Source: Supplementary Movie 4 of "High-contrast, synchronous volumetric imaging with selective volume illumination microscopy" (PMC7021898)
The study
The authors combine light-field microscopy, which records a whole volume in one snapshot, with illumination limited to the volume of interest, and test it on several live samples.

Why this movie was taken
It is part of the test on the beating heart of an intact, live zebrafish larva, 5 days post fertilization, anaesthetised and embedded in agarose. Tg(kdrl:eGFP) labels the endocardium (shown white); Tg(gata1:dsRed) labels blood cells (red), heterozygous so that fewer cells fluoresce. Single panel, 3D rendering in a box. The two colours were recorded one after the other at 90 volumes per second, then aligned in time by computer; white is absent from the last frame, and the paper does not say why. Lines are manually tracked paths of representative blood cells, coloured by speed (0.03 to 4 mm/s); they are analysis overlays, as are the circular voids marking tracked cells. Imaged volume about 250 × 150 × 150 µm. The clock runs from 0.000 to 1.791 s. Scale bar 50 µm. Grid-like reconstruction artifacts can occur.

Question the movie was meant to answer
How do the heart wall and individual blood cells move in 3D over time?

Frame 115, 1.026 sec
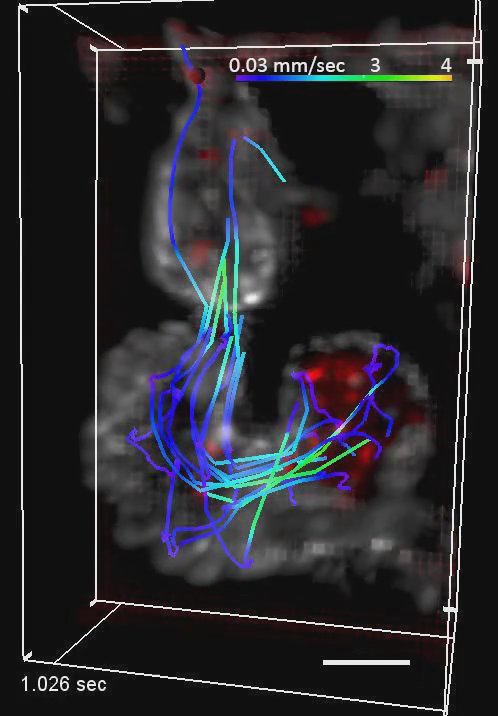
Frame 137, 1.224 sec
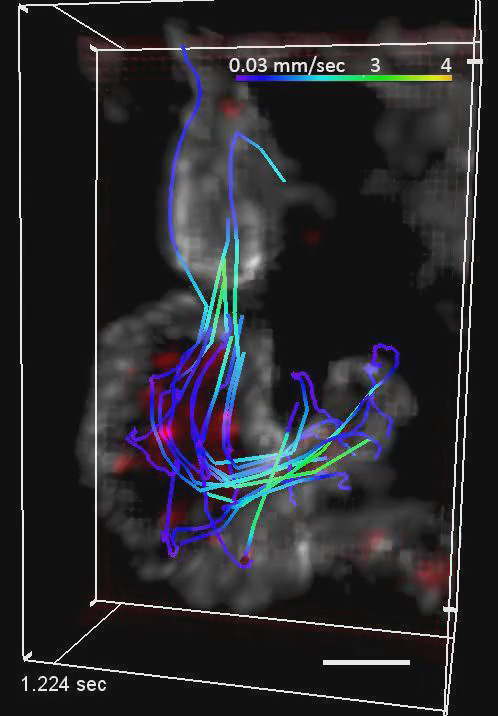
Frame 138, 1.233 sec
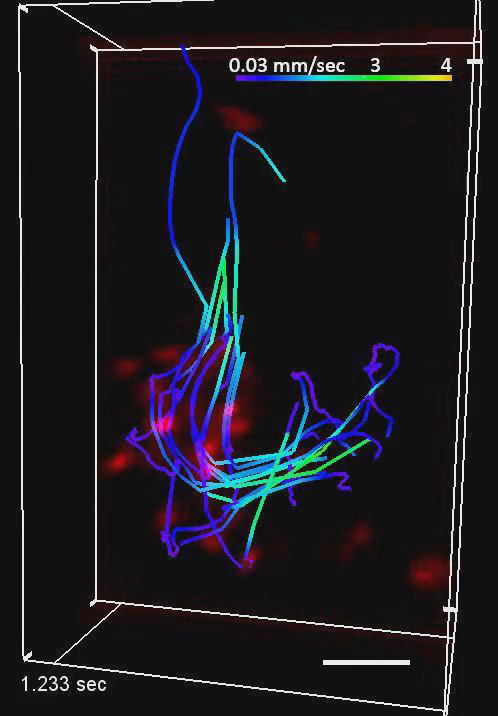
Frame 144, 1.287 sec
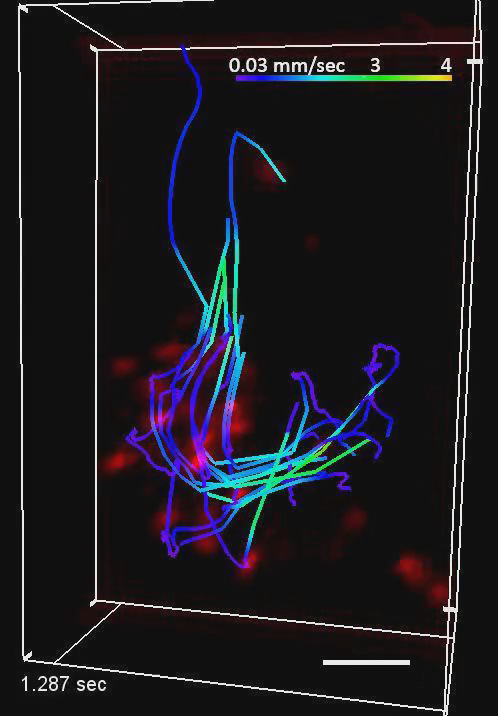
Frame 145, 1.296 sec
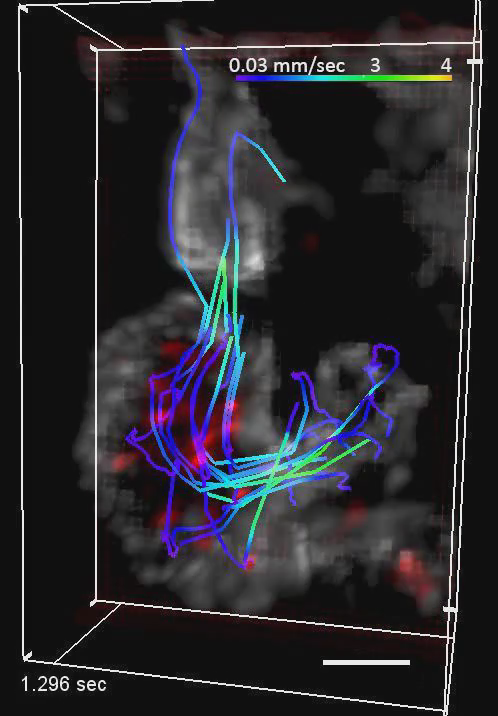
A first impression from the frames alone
A labelled blood cell creeps through a kdrl-negative gap beside the bulbus, far slower than intracardiac flow. Seen: from about frame 108, one faint gata1:dsRed spot sits just beyond the side branch. It drifts down through space with no clear kdrl:eGFP, toward the level between ventricle and atrium, and is still followable, fainter, at the end. It covers a few tens of µm in about 0.8 s, so roughly 0.05 mm/s by eye, against 2-3 mm/s in the canal. A similar faint spot crept over the same starting place at frames 68-85. The notes do not describe this path. Inference: a small vessel with weak kdrl signal fed by the side branch (for example an early hypobranchial-type artery), a vessel at another depth, or a cell loose in the pericardial space. Two spots using the same start favours a vessel over a lone stray cell.

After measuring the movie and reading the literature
Blood cell creeps down beside the heart outlet
In a 5-day-old zebrafish, one labelled blood cell drifts slowly towards the heart past its outlet, and a second follows a short part of the same line, probably inside a small vessel whose wall does not show in the movie.

First, what could not be shown. Whether the creeping cell is inside a vessel needs its depth, a vessel dye or many more cells, and none of these can be had from a rendered movie. Slow creep in the gap below the side branch was not seen in the paper's other blood-cell movie (0 of 2 recordings in Movie 7).

The observation itself is real. A compact red spot moves through the gap between heart outlet and atrium from frame 104 to about 194, roughly 40 µm in 0.8 s, about 0.05 mm/s in projection. It stands above the neighbouring empty gap, though tracking is weak at frames 152-162 and near the end. Frame duplicates fit resampling to the 9-ms clock, so playback does not explain the speed.

Two details change the first reading. The cell does not begin at the side branch: it can be followed back to frame 50, in front of that branch, at 0.11-0.13 mm/s. And the second spot, at frames 66-86, overlaps only about 10 µm of the lower path. So 1 of 2 spots covers the gap.

In the wide-field half of Movie 7, a cell creeps beside the upper bulbus at about 0.094 mm/s. This matches the upper part of the path, not the gap. Below the branches, Movie 7 cells arrive in bursts and look faster, which supports a channel there but speaks against it being always slow. Its SVIM half shows no creeper. Whether it is the same fish is not stated.

Missing kdrl is weak evidence against a vessel: fast blood cells in Movie 4 cross another window without rendered kdrl.

The best reading is a small vessel, about 80%. Its identity is open. Folding on the heartbeat found little pulsation, but speed peaks about a beat apart appear in the track; two lie where tracking is weak, and no control was run. Vein and hypobranchial-type artery remain equally possible; that artery is known to extend caudally along the ventral aorta from 3 days. A loose cell, a lymphatic and a ghost are less likely, not excluded.

The authors tracked 12 cells in the heart; the passages, Fig. 3, Supplementary Fig. 7 and captions I examined do not describe this one. What is left as new is one full and one partial path with speeds: a modest finding.

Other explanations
1. Cell loose in the pericardial or tissue space, about 9%. For: no wall, steady fading, only 1 cell over most of the gap. Against: continuous path from in front; second spot on part of the line.
2. Reconstruction ghost, about 4%. For: grid artefacts occur. Against: a compact spot moving smoothly for about 140 frames; no bright cell making the same movement was noticed. Not tested on raw data.
3. Lymphatic carrying a stray red cell, about 4%. For: slow. Against: more than one cell within 2 s. No lymphatic marker, so untested.
4. A kdrl-positive vessel at another depth, hidden by the single viewpoint: a variant of the vessel reading, not excluded. No kdrl lies on most of the lower path in this view.

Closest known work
PMC10444023 (opened), the nearest: in flk1:egfp zebrafish the hypobranchial artery extends caudally along the ventral aorta from 3 to 14 dpf. Same: region, age, direction. Differs: vessel wall anatomy near the midline; no blood-cell speed in the passages read.
PMC8091578 (opened): hypobranchial arteries and ventral aorta around the thyroid, 2-5 dpf, flk1:EGFP. No flow in the passages read.
PMC8284633 (opened): light-field tracking of dsRed blood cells inside the heart; not beside it in the passages read.
PMC13195751 (opened): a posterior ventral aorta segment at 50-72 hpf, another candidate for a caudally running vessel.
Left as new: one full and one partial cell path with speeds. Nine searches found no open paper giving this.

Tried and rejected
Repeated frames as the cause of slowness: rejected, evenly spaced and consistent with resampling. White-off segments: red continues. Steady, pulse-free flow: first thought supported, now withdrawn, because speed peaks roughly a beat apart are present and no positive control was run. Movie 7 as a repeat of the lower gap: withdrawn, because its creeper lies in front of the side branches. kdrl subtraction failed: my test classed all 199 frames as white-on, so white-off frames entered the mean, which dims but does not erase kdrl. Movie 6 kdrl was too blurred to show a wall.

